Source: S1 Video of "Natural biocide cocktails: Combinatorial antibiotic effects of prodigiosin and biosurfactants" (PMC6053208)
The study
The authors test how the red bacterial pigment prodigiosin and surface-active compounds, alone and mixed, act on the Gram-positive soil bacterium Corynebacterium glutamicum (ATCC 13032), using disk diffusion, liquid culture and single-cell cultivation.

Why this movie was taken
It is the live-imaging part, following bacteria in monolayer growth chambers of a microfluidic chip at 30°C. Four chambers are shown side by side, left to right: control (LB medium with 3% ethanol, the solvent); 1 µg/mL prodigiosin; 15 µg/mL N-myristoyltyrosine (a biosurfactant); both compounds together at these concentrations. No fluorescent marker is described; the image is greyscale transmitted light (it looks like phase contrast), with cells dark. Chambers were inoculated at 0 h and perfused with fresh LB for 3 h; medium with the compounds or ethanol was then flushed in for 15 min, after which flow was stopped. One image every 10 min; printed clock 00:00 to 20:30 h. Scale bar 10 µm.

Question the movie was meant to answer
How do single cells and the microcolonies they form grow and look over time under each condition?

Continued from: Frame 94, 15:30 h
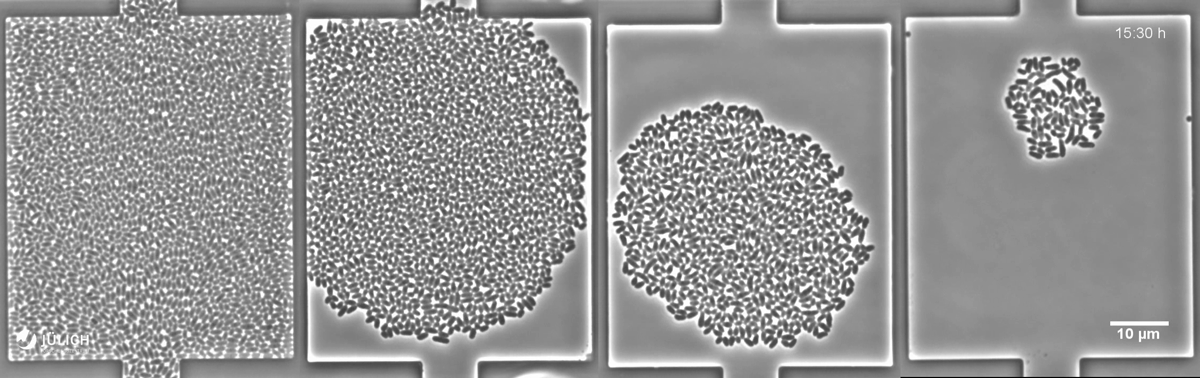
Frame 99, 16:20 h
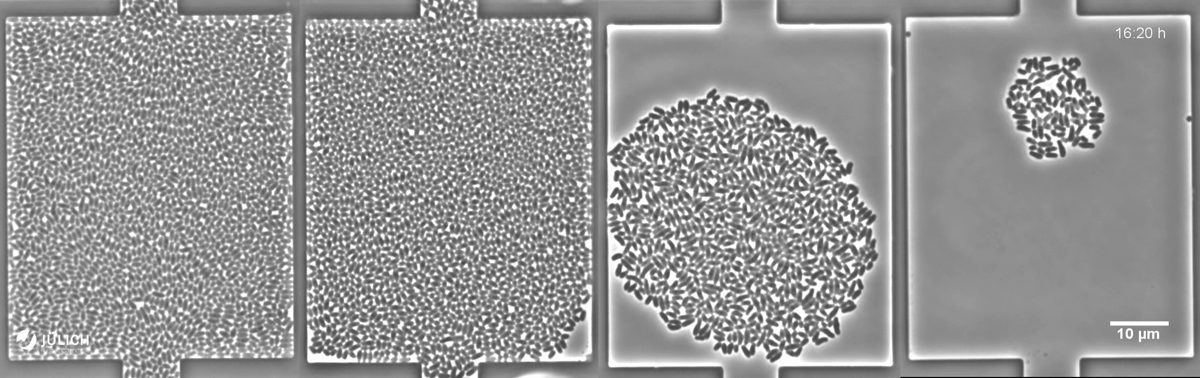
Prodigiosin-treated cells keep growing until they, too, run out of floor. Their front closes steadily along the side wall, reaches the chamber floor and enters the lower channel by about 16:10 h, leaving essentially one lower corner open by 16:20 h. The control reached a similar stage near 13:20 h, but only part of this 3 h lag belongs to the pigment. The control was already about 1.8-fold larger at exposure, and the gap grew to about 2.4-fold by 06:30 h and then stayed there until at least 12:00 h. The loss after exposure is thus under half a doubling, or about 1 h of growth, all of it early. Interior cells now look paler as they crowd, as the control's did, without clear lysis.

Surfactant-treated cells gain about 14% in area, meeting the side wall and nearing the floor. Many now appear longer, so elongation is probably outpacing division; the share of the colony taken up by gaps does not rise, so the gain is real biomass.

Combination rods only reorient around their gap within a fixed outline, and some interior cells look pale or blurred: arrest continues.

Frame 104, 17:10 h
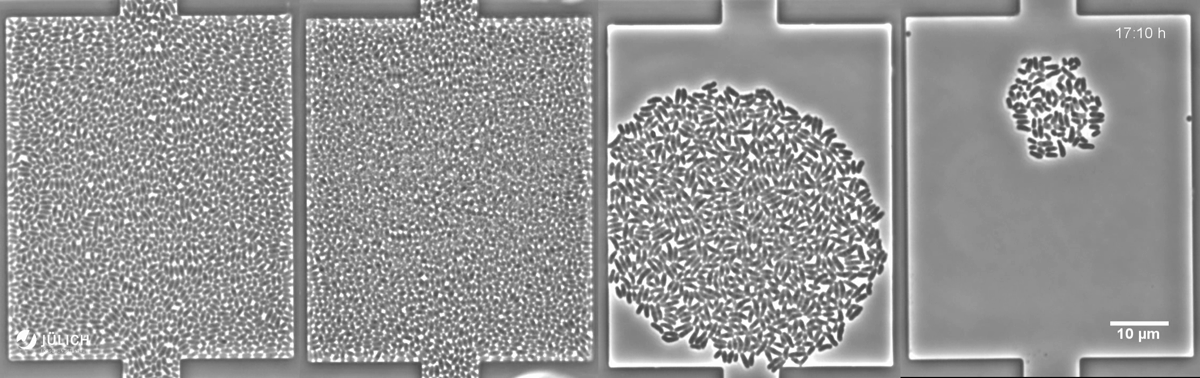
Prodigiosin-treated cells finish colonising their chamber: the last lower corner shrinks by 16:30 h and is occupied by about 16:40 h. The gaps between cells then become finer, and the sheet's motion drops sharply, from up to about 1 µm per 10 minutes while the corners were filling to 0.1–0.35 µm afterwards, directed toward the two channels. Growth therefore continues by tighter packing and export, as in the control, but slowly or against strong confinement. Area can no longer report its rate.

Surfactant-treated cells still grow at about their previous pace. Their colony gains roughly 12% in area, and interior cells move apart at about 0.19 per hour; together these give a doubling time of about 4–5 h. At its lower edge, a pair of curved rods is carried about 2 µm outward at a fairly steady pace without separating, so growth behind it supplies the push. Interior rods remain long and form small parallel stacks, which fits slow elongation with infrequent division.

Combination cells scarcely even reorient now; their outline and central gap persist. Nearly all remain sharply bounded, favouring sustained arrest over lysis, although dead cells that kept their envelopes could look the same.

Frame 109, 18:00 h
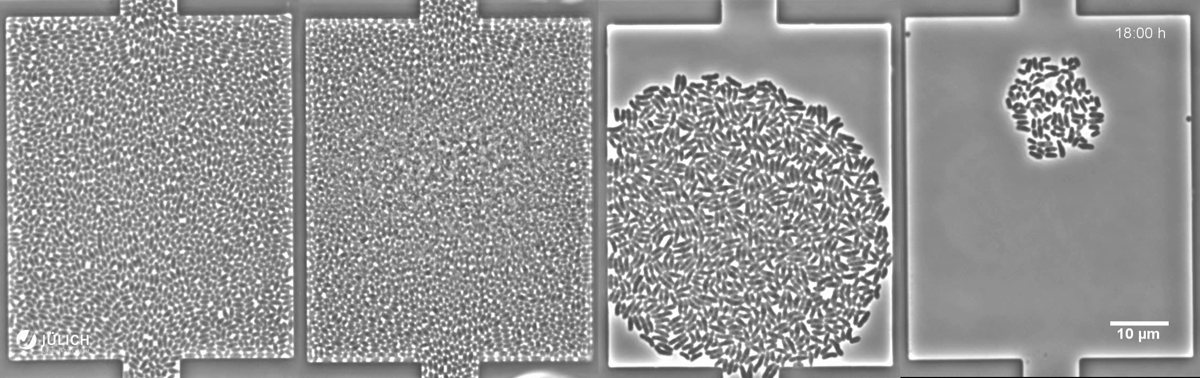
Surfactant-treated cells are still growing slowly. Their colony gains about 11% in area over 50 minutes and its interior cells still move apart at nearly 0.2 per hour, so the doubling time remains about 4–5 h. Individual rods and small stacks at the upper edge stay recognisable as they move outward by about 1 µm, with few clear divisions. Slow growth shared through the interior is therefore pushing a rim that divides little. The front presses along the side wall and into the lower channel, so the area gain is a minimum.

In the full prodigiosin chamber, central cells progressively lose their crisp outlines from about 17:30 h, while those near the walls stay distinct. Growth pressure may be tilting or stacking cells there, or bowing the chamber roof. Local loss of cell density is possible too, but ghost cells cannot be resolved.

Combination cells keep their central gap and nearly all their positions; a few interior ones look pale, but lysis is not evident. Packed control cells still drift from the middle toward both channels at up to about 0.5 µm per 10 minutes, roughly twice as fast as in the prodigiosin chamber, so that sheet continues to grow and export cells.

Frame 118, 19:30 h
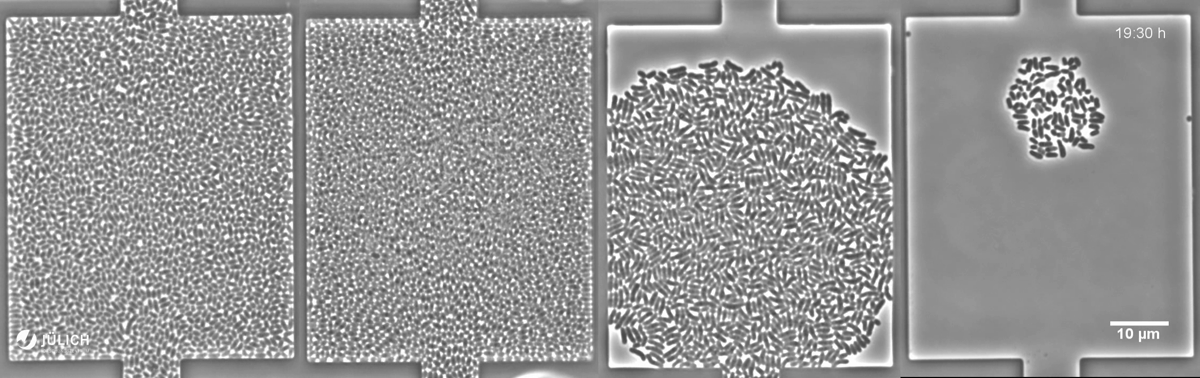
Surfactant-treated cells keep growing and dividing, but more slowly than before. Their upper front advances nearly 2 µm, and their contact with the side wall lengthens. At the rim, a curved rod becomes a sharply angled pair by 18:20 h, so wall separation by snapping still works, whereas a stack of parallel rods beside it is carried outward undivided. Visible area rises by only about 10% over 90 minutes. This is a minimum, because cells also press into the lower corners and channel, and a large internal gap closes by about 19:00 h. Interior cells now move apart at only 0.07–0.08 per hour, less than half the rate before 18:00 h, so the slowing is real; confinement or a depleted medium could contribute as well as the surfactant.

In the prodigiosin chamber, the blurred central patch fades and a finer, more even cell pattern is restored by about 19:20 h. This reversal argues against local density loss; crowded cells more likely tilted or overlapped and then settled.

Combination cells hold their positions and central gap, nearly all dark, so arrest continues without visible lysis. Control cells still drift toward both channels, now somewhat more slowly.

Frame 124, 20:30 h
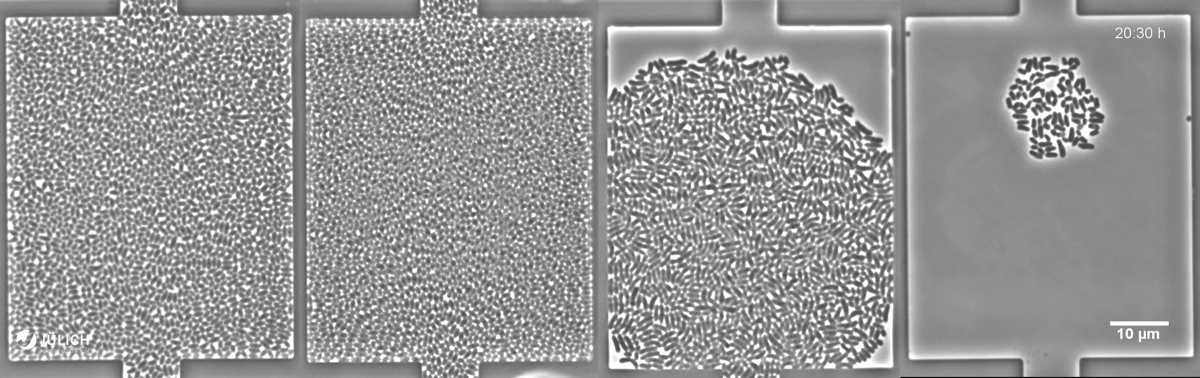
Surfactant-treated cells are still growing and dividing slowly as the movie ends. At the upper rim, a long angled rod becomes a three-pronged cluster with two upright rods by 19:50 h, most likely another snapping division, while the nearby parallel stack is only tilted and carried outward. The front advances roughly 1 µm in the hour, visible area gains about 5%, and cells nearly fill one lower corner, so slow growth inside the sheet still drives the rim.

Combination cells keep the same positions and central gap; nearly all stay dark, although a few are paler over part of their length. Having grown from four cells at exposure to roughly 85–100, with about sevenfold more dark cell area, they were arrested only after four or five divisions and at a smaller cell size. Open floor remains all around them, so lack of space is not the limit. Sustained membrane stress is a plausible cause, but viability and reversibility remain untested.

The full control and prodigiosin sheets still creep toward their channels. Overall, prodigiosin cost little growth, surfactant slowed it, and only the mixture stopped expansion. That fits a stronger combined effect, though one chamber per condition cannot prove synergy.

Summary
*C. glutamicum* elongates at its poles, divides by V-snapping and, being non-motile, builds a flat microcolony that spreads as interior growth pushes the rim. Before exposure (00:00–03:00 h) the lineages doubled every 1.1–1.5 h, the control fastest. From about 05:10 to 06:30 h growth faltered in every chamber, control included, then resumed from about 07:00 h, so this pause was probably a shared nutrient shift after flow stopped and not a drug effect. The control then doubled about every 1.8 h and filled its floor by about 13:50 h. Prodigiosin-treated cells kept the same pace and filled theirs by 16:40 h. Surfactant-treated cells nearly matched the control around 10:00 h, then slowed to a doubling time of about 3 h at 12:00–14:40 h, 4–5 h at 17:00 h and longer still after 18:00 h. Combination cells grew like the control until about 05:00 h, doubled in about 4.5 h by 10:00 h, and stopped gaining biomass near 14:00 h, finishing divisions to reach roughly 85–100 small cells with open floor around them. Probably the mixture disturbs the envelope enough to limit energy supply or wall synthesis, but the movie does not show the mechanism.

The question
The movie answers clearly how these colonies looked and grew, but only partly what the compounds do. At 12:40 h, the control spans its chamber, the prodigiosin colony is compact with short cells, the surfactant lineages have merged, and the combination is small. Much of the prodigiosin chamber's 3 h lag was already present at exposure, when the control was 1.8-fold larger; the loss afterwards was under half a doubling, all before 06:30 h. Between 16:20 and 20:30 h, surfactant cells look longer and still advance, whereas the combination outline is unchanged and nearly all its cells remain dark, without visible lysis. Thus prodigiosin cost little growth, the surfactant slowed it, and only the mixture stopped expansion. Unequal founders, unequal baselines, one chamber per condition and no viability marker leave synergy and killing unproven. In the full chambers, area hides late effects; cells still drift toward the channels, faster in the control than with prodigiosin.

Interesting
1. Combination cells arrested late, after about 20-fold growth in number but only sevenfold in cell area since exposure, because division outlasted biomass growth. Until 09:10 h their fold increase was no worse than the surfactant colonies'. Damage may accumulate, or reserves may run out. The delay is clear; its cause is a guess. Replicates with membrane-potential and permeability dyes, followed by washout into fresh LB, would separate depolarisation, death and reversible arrest.

2. Surfactant-treated cells became longer after about 16:00 h, while control and prodigiosin cells stayed short. The colony did not loosen, so division may simply lag elongation. I am moderately sure of the length difference, since crowding differs too. Segmentation at matched colony sizes, with DivIVA and FtsZ reporters, would test this.

3. Prodigiosin-treated cells lost ground only in the first two to three hours, then kept the control's pace. Cells may adapt, or bind and dilute the pigment; in *E. coli*, growth resumes once prodigiosin is removed or diluted (PMC5017725). The recovery is fairly clear in this lineage, the reason unknown. Continuous perfusion, re-dosing and measurement of pigment per cell would distinguish these.

